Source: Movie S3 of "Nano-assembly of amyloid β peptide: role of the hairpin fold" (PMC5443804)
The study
The authors use synthetic Aβ(14–23) peptides, as a linear monomer or as two copies joined by a YNGK turn (hairpin), to ask how the hairpin fold affects assembly. In one method, a Cy3-labelled hairpin in solution meets unlabelled peptides tethered to a glass coverslip by PEG, and the duration of fluorescence bursts gives the lifetime of each complex.

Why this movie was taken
It is a control for the lifetime measurements, labelled "Photo bleaching test", among controls on the dye's photophysical properties and on non-specific adsorption. No cells are present. Imaging in the study is by objective-type TIRF microscopy, 532 nm excitation, 100x objective, EMCCD camera. Single panel; the orange colour is presumably a false-colour scale of Cy3 intensity. The available text does not say exactly which Cy3-labelled sample is on the surface or how it is attached. The paper's TIRF videos were recorded at 100 ms resolution; the interval in this file is not stated separately. No clock or scale bar is visible in the supplied frames.

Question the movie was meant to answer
How does the fluorescence of individual spots behave over time under continued laser illumination?

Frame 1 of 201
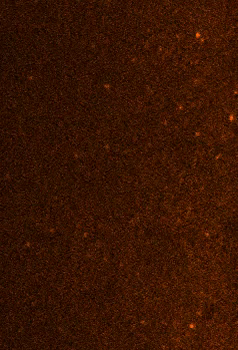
Cy3 molecules held at a glass surface are the working parts here, probably carried on Aβ(14–23) peptide, though the available text does not specify the labelled sample or its attachment. In the main assay, a Cy3-labelled hairpin diffuses through solution until it pairs with a PEG-tethered peptide. Residues 14–23 include the hydrophobic LVFFA core, known from other work to drive Aβ strands together. Only dye within roughly 100–200 nm of the glass is strongly excited in TIRF, so a captured peptide appears as a steady spot and goes dark when the complex separates. Cy3 can also go dark without any separation, by irreversible photobleaching or by reversible blinking. This control asks how long spots survive under the laser, because bleaching faster than dissociation would make complexes look falsely short-lived.

At the start, the surface carries a sparse population of emitting Cy3, with roughly fifteen discernible spots spaced widely enough to follow individually. A few are clearly brighter than the rest, which could reflect several dyes in one spot, such as a small oligomer, or simply uneven illumination, since the background also rises toward the brighter spots. One frame cannot tell single dyes from clusters; single-step loss would favour single dyes.

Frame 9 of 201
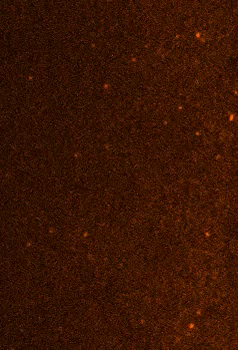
The Cy3 population is intact after these first frames. More than twenty spots, dim ones included, stay above the local background in every frame and at the same places, so the dyes are held at the glass rather than diffusing, and none has gone dark.

What varies is output from frame to frame. The dye left of the bright edge spot and the faint partner beside the brightest upper spot dip by about a third and come back, but neither reaches background. A dye that blinked off, or a peptide that left and was recaptured, should empty its site for that time. These dips are partial and unsynchronised, so photon and camera noise explains them best.

If frames are 100 ms apart, this covers only about 0.8 s, so it shows merely that most dyes outlast that. No stepwise loss has yet separated single dyes from clusters.

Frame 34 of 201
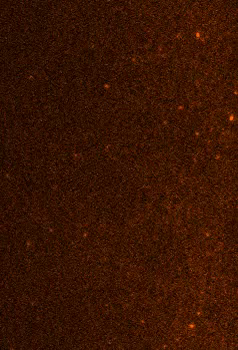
Cy3 holds up under the laser: every clear spot still emits, and the brightest dyes, at the upper right, near the edge and at the lower right, are as strong as before at the same sites. Their carriers therefore stay attached too, since dissociation would also have darkened them.

The dimmer dyes fluctuate by roughly a fifth around steady means. Those midway down the left half, at the upper left and at the lower right weaken and strengthen in turn but stay well above background. Only a weak emitter just below the lower-left pair comes close to background, in the last frame. One such frame is expected from noise in a dye this dim and is too little to call bleaching.

If frames are 100 ms apart, about 3.3 s have passed. With about twenty independent single dyes and no loss, mean bleaching time is probably above 20 s under this illumination. Without a stepwise drop, single dyes and clusters remain unresolved.

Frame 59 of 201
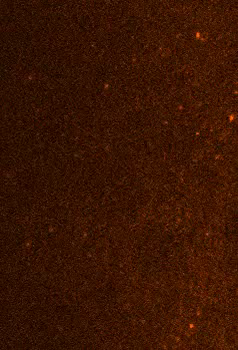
Cy3 shows no bleaching in this interval: all clear spots emit from the same sites, so both fluorophore and attachment have lasted.

The weak emitter below the lower-left pair, near background at the end of the last interval, is back at its usual level for most of this one, so that dip was not a permanent loss. The dye midway down the left half runs at about half its usual height for a few frames near the end and then partly recovers, while the lower-centre dye is weaker than usual but still clearly above background. Bleaching a single Cy3 would leave nothing at the site, so these partial dips do not fit it; noise or a small change in dye output does.

At 100 ms per frame, about 5.8 s have elapsed. With about twenty dyes still on, mean bleaching time is probably above roughly 40 s. No clean step yet reveals how many dyes each spot carries.

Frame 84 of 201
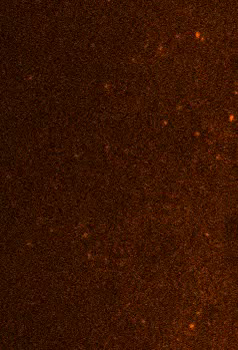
The Cy3 population again loses no member. The dye midway down the left half and the lower-centre dye, both weak at the end of the last interval, are back at their usual heights, as expected if their output was merely noisy. A fainter dye midway down the left-centre drops near background for about one frame and returns.

The dye on the lower right and the one in the upper right below the brightest pair vary by up to about a third without emptying their sites, and the three brightest hold steady. The dips are not shared between dyes, so they do not report a common change in excitation.

No new spot appears and stays, so fresh binding is not replacing lost dyes. At 100 ms per frame, about 8.3 s have passed; about twenty single dyes without a loss suggest a mean bleaching time probably above 50 s, though multi-dye spots could inflate that figure.

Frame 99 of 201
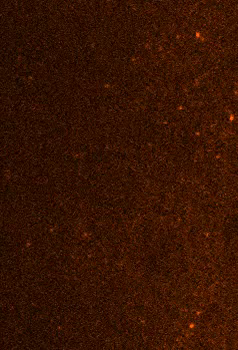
The Cy3 dyes continue to emit without a bleaching step, and in this interval none of the clear spots approaches background even for one frame. The dye below the brightest upper-right pair, weaker at the end of the last interval, is back to full height. The lower-centre dye and the one just left of the recovered dye keep emitting through the final frame.

The small dye nearest the brightest upper pair becomes somewhat brighter, by about a fifth, with no change in its neighbours. A gain at one site cannot be bleaching; a small shift in dye height or orientation near the glass could cause it, but that is a guess.

At 100 ms per frame, about 9.8 s have passed. If about twenty spots are independent single dyes, having no loss among them puts mean bleaching time probably above 65 s. Multi-dye spots would weaken that inference, and no clean step yet rules them out.

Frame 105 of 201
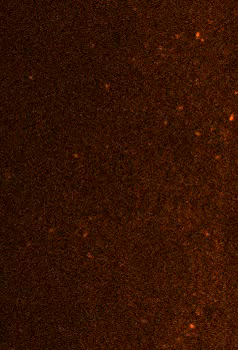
The Cy3 population did not change over these six frames: every clear spot emits in each of them, and the three brightest stay at full strength, so nothing has bleached or left.

The diffuse background does change, falling by about 4%. It falls equally on the strongly and weakly lit sides, and the spots do not dim with it, so the excitation reaching the dyes is probably unchanged; stray light or the camera's offset is a likelier source than dye loss in solution.

The lower-centre dye and the one left of upper centre are a little weaker at the end and the dye midway down the left half is stronger. These uncoordinated changes fit noise better than progressive bleaching. At 100 ms per frame, about 10.4 s have passed, too little extra time to change the lifetime estimate.

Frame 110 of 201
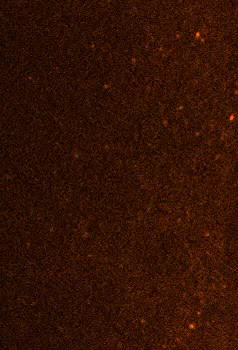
The Cy3 population shows no loss: every clear dye stays well above background in all of these frames. The lower-centre dye is stronger than at the start, which an irreversibly bleached fluorophore could not be, while the dye on the right below the bright edge spot weakens by about a third and is still plainly on.

The diffuse background keeps falling slightly, and the dyes again do not follow it. That separates the two: the spots report attached fluorophores under steady excitation, whereas the change in haze probably comes from outside the dyes.

The three brightest dyes persist in place with no step in output. Their peaks sit near the top of the display range, which flattens their fluctuations, so their apparent steadiness alone does not show how many fluorophores they carry. About half a second more, at 100 ms per frame, leaves the lifetime estimate unchanged.

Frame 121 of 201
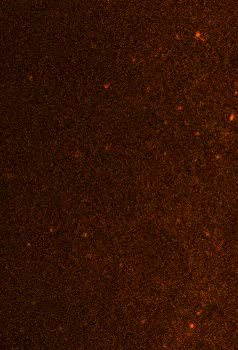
The Cy3 population again loses no member. The dye on the right below the bright edge spot is back at its usual height, so its weakening was not a bleaching step, and the dyes left of upper centre and in the lower-left pair keep emitting throughout. A small dye left of the upper-right group dips to about half strength for a frame near the end and is still detectable.

The diffuse background reaches its lowest level early in this interval, about an eighth below its starting value, and begins to recover. The dyes do not weaken with it: the brightest three are, if anything, slightly stronger. A fall in laser power should have dimmed them, so survival here is not an effect of gentler illumination.

Fluctuations remain uncoordinated, as expected for noise in separate emitters. At 100 ms per frame, 12 s have passed. About twenty independent single dyes surviving this long would put mean bleaching time probably above roughly 80 s, subject to the multi-dye caveat.

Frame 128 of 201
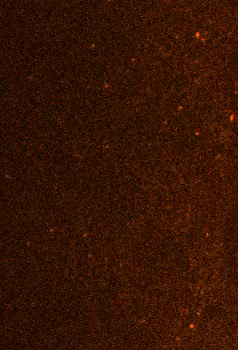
The Cy3 population again shows no loss over these seven frames. The small dye in the upper left-centre strengthens and is clear at the end, and the larger one below it stays bright throughout. The leftmost lower dye falls to about 40% of its usual height for one frame and is back in the next, still without emptying its site; noise explains a dip that brief and partial.

The upper-left dye, the lower-centre dye and the one below the bright edge spot end slightly weak but well above background. No site gains a lasting new signal, so no peptide is seen to bind.

The diffuse background continues to recover without any matching change in the dyes. The three brightest spots show no lasting step, so their dye number remains unknown. At 100 ms per frame, 12.7 s have passed, and the lifetime estimate stands.

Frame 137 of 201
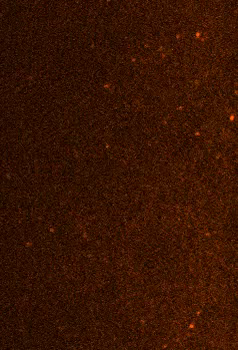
The Cy3 population loses no member, and the three dyes that ended slightly weak are still emitting at their own sites. The lower-centre dye and the one below the bright edge spot each fall to a little over half their usual height for a frame or two and then recover; the upper-left dye ends at the low side of its range. All three therefore keep a working fluorophore and, most simply, their attachment.

The small signals left of the brightest upper pair have been emitting at these places before, so they are attached dyes rather than arrivals. The right-hand member of the lower-left pair ends weaker but clear. No new spot is established, so neither stable nor brief binding is seen.

The three brightest spots show no lasting step, so dye number stays unresolved. At 100 ms per frame, 13.6 s have passed, which barely changes the lifetime estimate.

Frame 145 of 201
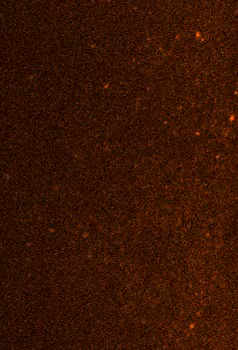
The Cy3 population again shows no bleaching. Every clear dye is above background in each of these frames, and the right-hand member of the lower-left pair and the dye below the bright edge spot return to their usual heights. The small dye nearest the brightest upper pair stays on throughout, which fits an attached emitter rather than a passing peptide.

The dye midway down the left half, strong early on, ends a little weaker but clearly visible, as do the lower-centre dye and the one above the bright lower-right spot. None of these changes is large enough to be loss of a fluorophore, and no site shows a peptide arriving.

The diffuse background is now back near its starting level. The three brightest spots persist without a clear step, so dye number remains unresolved. At 100 ms per frame, 14.4 s have passed, and the lifetime estimate stands.

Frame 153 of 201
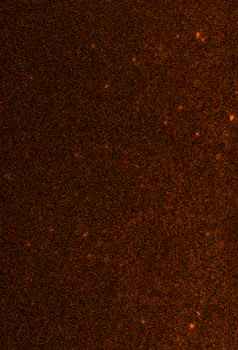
The Cy3 population did not visibly change: no clear dye goes dark, and none is newly bound. The lower-centre dye and the one above the bright lower-right spot end stronger than they began, which shows directly that neither had bleached.

The dye midway down the left half holds its usual height, while the one left of upper centre and the one below the bright edge spot end slightly dimmer as two small upper dyes end brighter. Opposite changes in neighbouring dyes are what independent noise gives, and a common loss of excitation would not produce them.

The three brightest spots show no lasting step, so dye number remains unresolved. At 100 ms per frame, 15.2 s have passed, and the lifetime estimate keeps its multi-dye caveat.

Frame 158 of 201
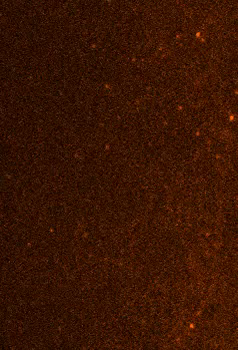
The Cy3 population again shows no loss. The dye left of upper centre and the one below the bright edge spot stay on throughout, so each keeps a working fluorophore at its site.

The dye above the bright lower-right spot remains clear to the end. The upper-left dye and the lower-centre dye finish in the lower part of their ranges but still well above background, so neither has been dark. Meanwhile the left member of the lower-left pair strengthens, so there is no shared decline.

The three brightest spots show no step, leaving dye number unresolved. At 100 ms per frame, 15.7 s have passed, and the lifetime estimate is unchanged.

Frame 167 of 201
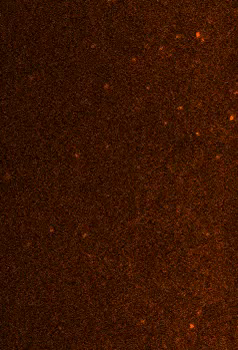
The Cy3 population again loses no member. The lower-centre dye, weaker at the end of the last interval, is back above its usual height, and the upper-left dye and the one above the bright lower-right spot stay on in every frame. None of these sites has been empty, so bleaching, and release followed by recapture, are both unnecessary.

Of two neighbouring emitters midway down the left half, the left one strengthens while the right one stays near its usual level, so their fluctuations look independent.

The three brightest spots persist without a step, leaving dye number unresolved. At 100 ms per frame, 16.6 s have passed. About twenty independent single dyes without a loss would now put mean bleaching time probably above roughly 110 s, with the same multi-dye caveat.

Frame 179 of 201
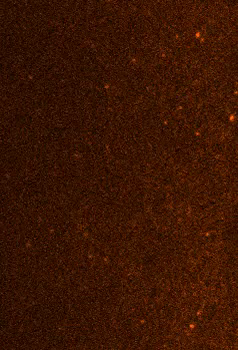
The Cy3 population again shows no lasting loss among its clear spots. The right-hand emitter midway down the left half and the upper-left dye stay on, and the lower-centre dye ends stronger than average.

The deepest dip belongs to the dye left of the group below the brightest upper pair, which falls to about a third of its usual height for one frame and is back within a few frames. A very short blink within that frame is possible, but even then the site was not empty for the whole frame, and one dip of this size is expected from noise among so many readings. A small upper dye is faint only in the last frame. The lower-left pair and the dye below the bright edge spot end weaker but clear.

Weak signals on the right and below the lower-left pair were present earlier, so they are not new binding. The three brightest spots show no lasting step. At 100 ms per frame, 17.8 s have passed, and the lifetime estimate barely changes.

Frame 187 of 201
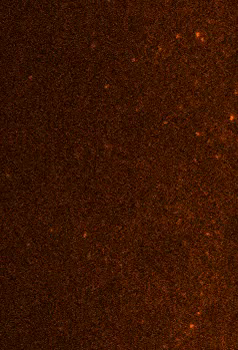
The Cy3 population again loses no member. The right member of the lower-left pair is stronger than it has usually been, its partner stays on, and the dye below the bright edge spot emits in every frame. The small upper dye that was faint at the end of the last interval is back at its site. The upper-left dye also stays on throughout.

The lower-centre dye ends in the lower part of its range but is not dark. Left of the brightest upper pair, two separate dyes, each at a fixed place, explain the signals there; neither moves, and no peptide is seen to bind.

The three brightest spots show no lasting step, so dye number stays unresolved. At 100 ms per frame, 18.6 s have passed, and the lifetime estimate barely changes.

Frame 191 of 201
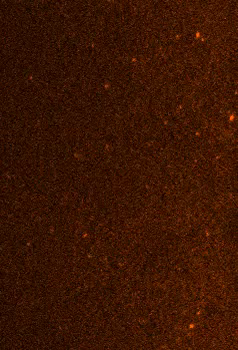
The Cy3 population shows no change over these four frames beyond noise: every clear dye emits in all of them. The dye just above the bright lower-right spot dips to a little over half strength for one frame and recovers, the upper-left dye stays visible, and the small dye nearest the brightest upper pair is on throughout, as an attached emitter should be.

The right member of the lower-left pair remains brighter than earlier while the left one ends weaker, and the lower-centre dye is at the low end of its range. Since a gain and a loss occur side by side, no common change in excitation is implied.

The three brightest spots show no step, so dye number remains unresolved. At 100 ms per frame, 19.0 s have passed, and the lifetime estimate is unchanged.

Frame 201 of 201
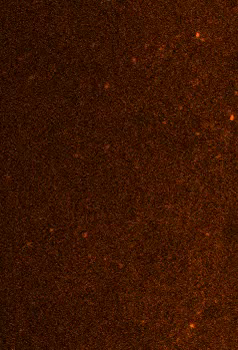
The Cy3 population reaches the end of the recording with no dye bleached or released. Every clear spot present at the start is still emitting in these last frames, at 80% or more of its starting height. The upper-left dye, the small one in the upper left-centre and the one nearest the brightest upper pair are weak in the last frame but above background, as noise in dim emitters allows.

The three brightest spots persist without a lasting step. Whether they hold one dye or several remains unknown.

At 100 ms per frame, the movie spans 20 s. About twenty independent single dyes all surviving would put mean bleaching time probably above roughly 130 s. If the lifetime assay used the same illumination, bursts of a few seconds would mostly end by dissociation rather than bleaching. No dye here shows a clear dark gap lasting a frame or more, so blinking would rarely split such bursts.

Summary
The system is a sparse set of Cy3 fluorophores held at glass, probably through Aβ(14–23) peptide or its linker, though the labelled sample is not specified. TIRF excites dye near the surface, so a spot goes dark if its dye bleaches or blinks, or if its carrier leaves. About fifteen spots are discernible by eye at frame 1, and more than twenty can be followed. All are at the same sites at frame 201 (20 s if frames are 100 ms apart), at 80% or more of their starting height. The dimmer dyes vary by about a fifth from frame to frame, independently of one another, without going dark: of 4,600 readings from 23 spots, one falls to background level. No spot bleaches or leaves, and no new one binds, even briefly. The diffuse background falls by an eighth near frame 113 and recovers by about frame 145, but the dyes do not follow it, so excitation probably stayed steady.

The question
The movie answers this. Under continued illumination, individual spots keep a steady mean output with frame-to-frame noise, from frame 1 to 201. Bleaching is therefore slow on this timescale. With about twenty independent single dyes and no losses in 20 s, mean bleaching time would probably exceed roughly 130 s. The movie gives only this lower bound, because no bleaching step occurs. The frame interval is assumed, and spots might contain several dyes or a photostable contaminant. In the paper's two assembly–disassembly movies, also 201 frames long, most spots clear at the start are gone by the end (37 of 45 and 17 of 24), against none of 17 here by the same measure. If the illumination matches, those bursts end mainly by dissociation rather than bleaching.

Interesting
First, no spot shows a single-step loss, and a few are much brighter than others. The bright ones could be small oligomers, contaminants, or single dyes under stronger light; I am unsure which. Twenty seconds may simply be too short: a related dye, Cy3.5, has been reported to last about nine minutes under FRET, slightly longer than Cy3 (PMC9957830). The three brightest lie near the top of the display range, which flattens their fluctuations, but their dimmer flanks also hold within about a tenth. Illuminating until all spots bleach and counting steps (as in PMC8336786), alongside a dye-free surface, would test this.

Second, the flicker looks like noise, not blinking. A dark gap of one full frame would have been detected about 98% of the time, and no clear spot shows one. Blinks much shorter than a frame cannot be excluded. Faster recording at several laser powers would test for them.

Third, a few dyes drift in brightness over the movie in opposite directions: one at the lower right loses about a fifth, while the one nearest the brightest upper pair gains about a quarter. Small changes in dye height or orientation could do this, as could slow changes in local illumination; I have low confidence in either. The spots stay at fixed sites, so their carriers seem firmly attached, but not necessarily by specific tethering. Omitting the tether or washing with denaturant would distinguish tethering from adsorption.

